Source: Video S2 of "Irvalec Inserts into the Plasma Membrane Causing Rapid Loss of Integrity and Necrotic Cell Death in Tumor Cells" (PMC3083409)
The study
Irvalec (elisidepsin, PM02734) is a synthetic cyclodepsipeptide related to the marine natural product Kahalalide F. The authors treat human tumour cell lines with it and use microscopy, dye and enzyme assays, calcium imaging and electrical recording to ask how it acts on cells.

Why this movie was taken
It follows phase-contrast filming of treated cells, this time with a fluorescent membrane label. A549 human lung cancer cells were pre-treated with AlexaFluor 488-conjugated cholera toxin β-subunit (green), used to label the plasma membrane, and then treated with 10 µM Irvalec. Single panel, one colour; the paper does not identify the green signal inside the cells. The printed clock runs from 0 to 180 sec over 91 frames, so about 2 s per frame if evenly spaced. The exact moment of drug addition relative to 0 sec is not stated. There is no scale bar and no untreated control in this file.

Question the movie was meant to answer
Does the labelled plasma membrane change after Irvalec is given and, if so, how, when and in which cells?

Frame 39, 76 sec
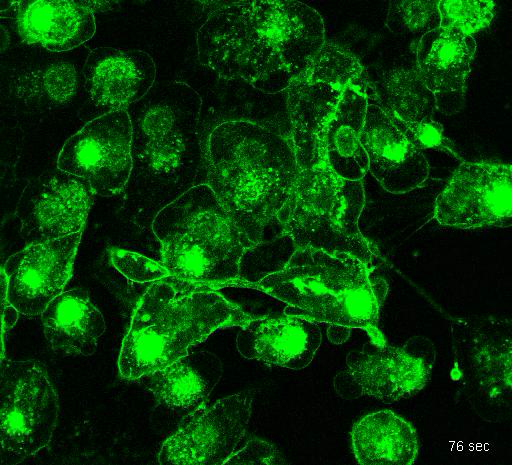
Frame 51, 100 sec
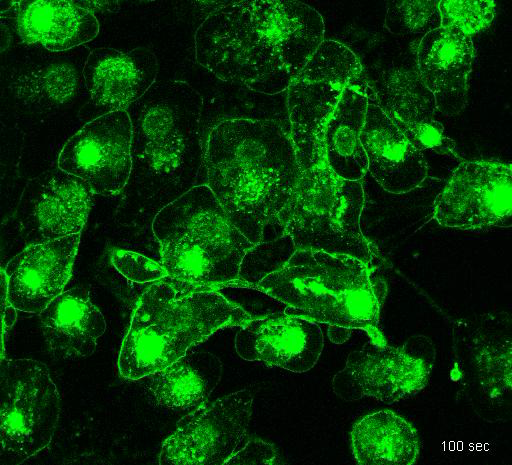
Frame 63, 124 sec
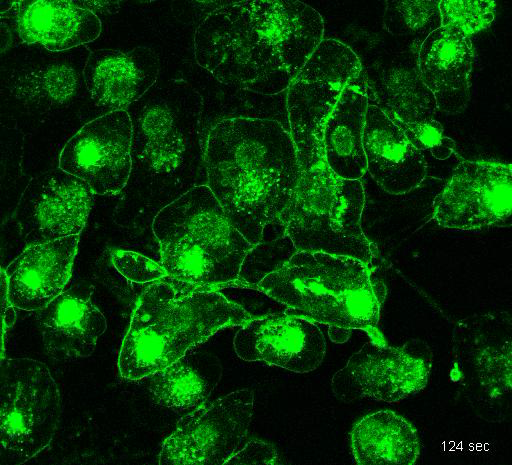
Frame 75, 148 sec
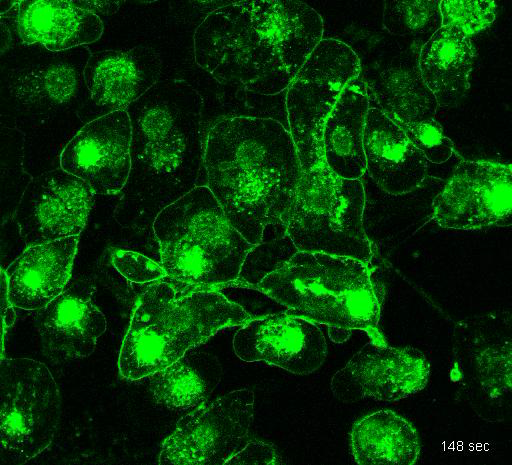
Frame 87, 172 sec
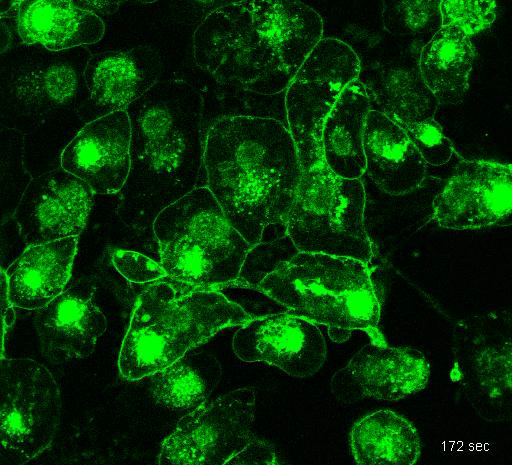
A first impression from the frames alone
One bleb collapses while blebs on the other side of the same cell merge, suggesting fluid exchange between lobes. Seen (earlier notes): the end bleb holds its height to about 116 s and falls to about a third by about 136 s, while the opposite side blebs join into a smooth slope in the same period and neighbouring cells hold their shape. Inference: lobes of one cell may be hydraulically connected, so opening a wider lobe at lower pressure drains a smaller one. A local leak or pinch-off would also deflate it. The time match is suggestive only.

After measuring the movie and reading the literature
One drug-swollen bleb deflates without visibly refilling others
In one lung cancer cell swelling under Irvalec, a large surface bubble shrinks within about 20 seconds while none of the three other lobes measured on that cell shows a clear matching gain, so leakage fits at least as well as fluid passing between lobes, but where the fluid went was not tested.

The fate of the fluid cannot be tested here: this movie has no cytosolic or permeability dye and no z-stack. What can be tested is whether the bleb collapses and whether sister lobes visibly gain.

Irvalec makes A549 cells swell and raise dim blebs bounded by labelled membrane. The reported upper-right bleb does collapse. It grows until about frame 55, then its rim slides inward from 26.3 to 14.3 px, with its midpoint at 126 s and a 10-90 % time of 16 s. The field does not jump or drift enough to explain this, and the body keeps its texture. A stub remains and no detached vesicle is seen.

Other parts of the description fail. The upper-left blebs had largely joined before the collapse and were already losing area. Neighbours do not all hold their shape: of 11 isolated lobes traced, two lost more than 10 px, this one and a lobe on another cell with its midpoint at 135 s; three shrank by 1-4 px and six held or grew. So rapid deflation is the exception, 2 of 11 in this one field.

Gain against loss gives a mixed answer. Of four lobes on the cell, one collapsed, two shrank mildly and one, at lower left, grew. Ridge tracing shows that lobe growing no faster than before and stalling as the collapse ends. Threshold tracing gives a small excess, up to 0.45 px at frames 60-64 with noise near 0.25 px, and dates the slowing earlier, at frame 56. Rough volumes are about 11,000 px3 lost against at most 3,600 gained. Thus transfer to a visible lobe probably cannot account for most of the loss, but a minor share, or flow into the body or out of the slice, remains possible.

Net loss from a permeabilised cell with one bleb yielding is my best guess, about 45 %. In-slice area falls, the bottom lobe declines fastest as the collapse begins, and other A549 fields under the drug lose calcein and admit propidium over these minutes. Against it, no tear is visible, rim label brightens, and the lower-left lobe stays inflated. The cause is inferred, not seen.

Four other movies were opened. Only the HeLa one resolves blebs, and no similar event was noticed. The source paper shows this field only at 0 and 20 s and, in the passages read, reports bleb growth alone. Toxin-induced blebs that later retract are known in corneal cells, and pressure sharing between blebs is an established, cell-type-dependent question. What remains new is modest: the timing of a fast deflation in one cell, and a less sharp one in a second.

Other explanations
1) Transfer to another lobe (first reader). About 20 % as main cause. FOR: lower-left growth continues during the collapse and stops when it ends; threshold residual +0.2 to +0.45 px at f60-64. AGAINST: no clear acceleration by ridge tracing; rough rotational volumes give about 11,000 px3 lost and at most about 3,600 px3 gained (full sphere), inside the prior trend; the other two lobes shrink. A share of up to about one third is not excluded.
2) Return into the cell body or a lobe above/below the slice. About 22 %. No z data; body outline does not widen in the slice.
3) Bleb tilts out of plane. About 7 %. The rim stays continuous and brightens, though nearness to the bright body may cause part of this.
4) Pinch-off. About 2 %; no vesicle seen and shrinkage is gradual.
5) Actomyosin retraction. About 4 %; not expected in a necrotic permeabilised cell, but actin was not imaged.

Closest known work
Nearest opened: PMC6586354 (passages): Serratia pore-forming toxin causes corneal-cell blebs that grow over time and then 'retract into the cell body' as cells round up. Same: toxin-induced blebs retract. Differs: agent, cell type, timescale of hours against seconds. What is left: the timing of one fast deflation in an Irvalec-treated cell, with sister lobes measured.
PMC3989058 (review, passages): whether pressure relief at one site affects blebs elsewhere differs among living cell types.
PMC4608773 (passages): elisidepsin giant vesicles and PI uptake; no deflation in passages found.
PMC3083409 (source, passages and figures): same field, growth only.
Not opened, abstract only: PMC6391022 (bleb inflation by cytoplasm redistribution), PMC4632591 (retraction model).

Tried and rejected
Circle fits to UR unstable; its maximum-distance column was contaminated (constant 38). Lower-left area at thresholds 16 and 20 failed when hole filling dropped out. Upper-left hull-notch area noisy, includes background. Whole-field gain/loss masks dominated by hole filling. Breakpoint fits for lobes E, F, G, D hit search limits; replaced by the line-trace count in a check. The difference image suggests the left edge of the lobe-A cell moves inward, but a traced rim there was flat at 427.5-428.5 px f58-f91 on an uncertain edge, so whole-cell shrinkage of that cell is not claimed. No lobe-wise balance was done for that cell.

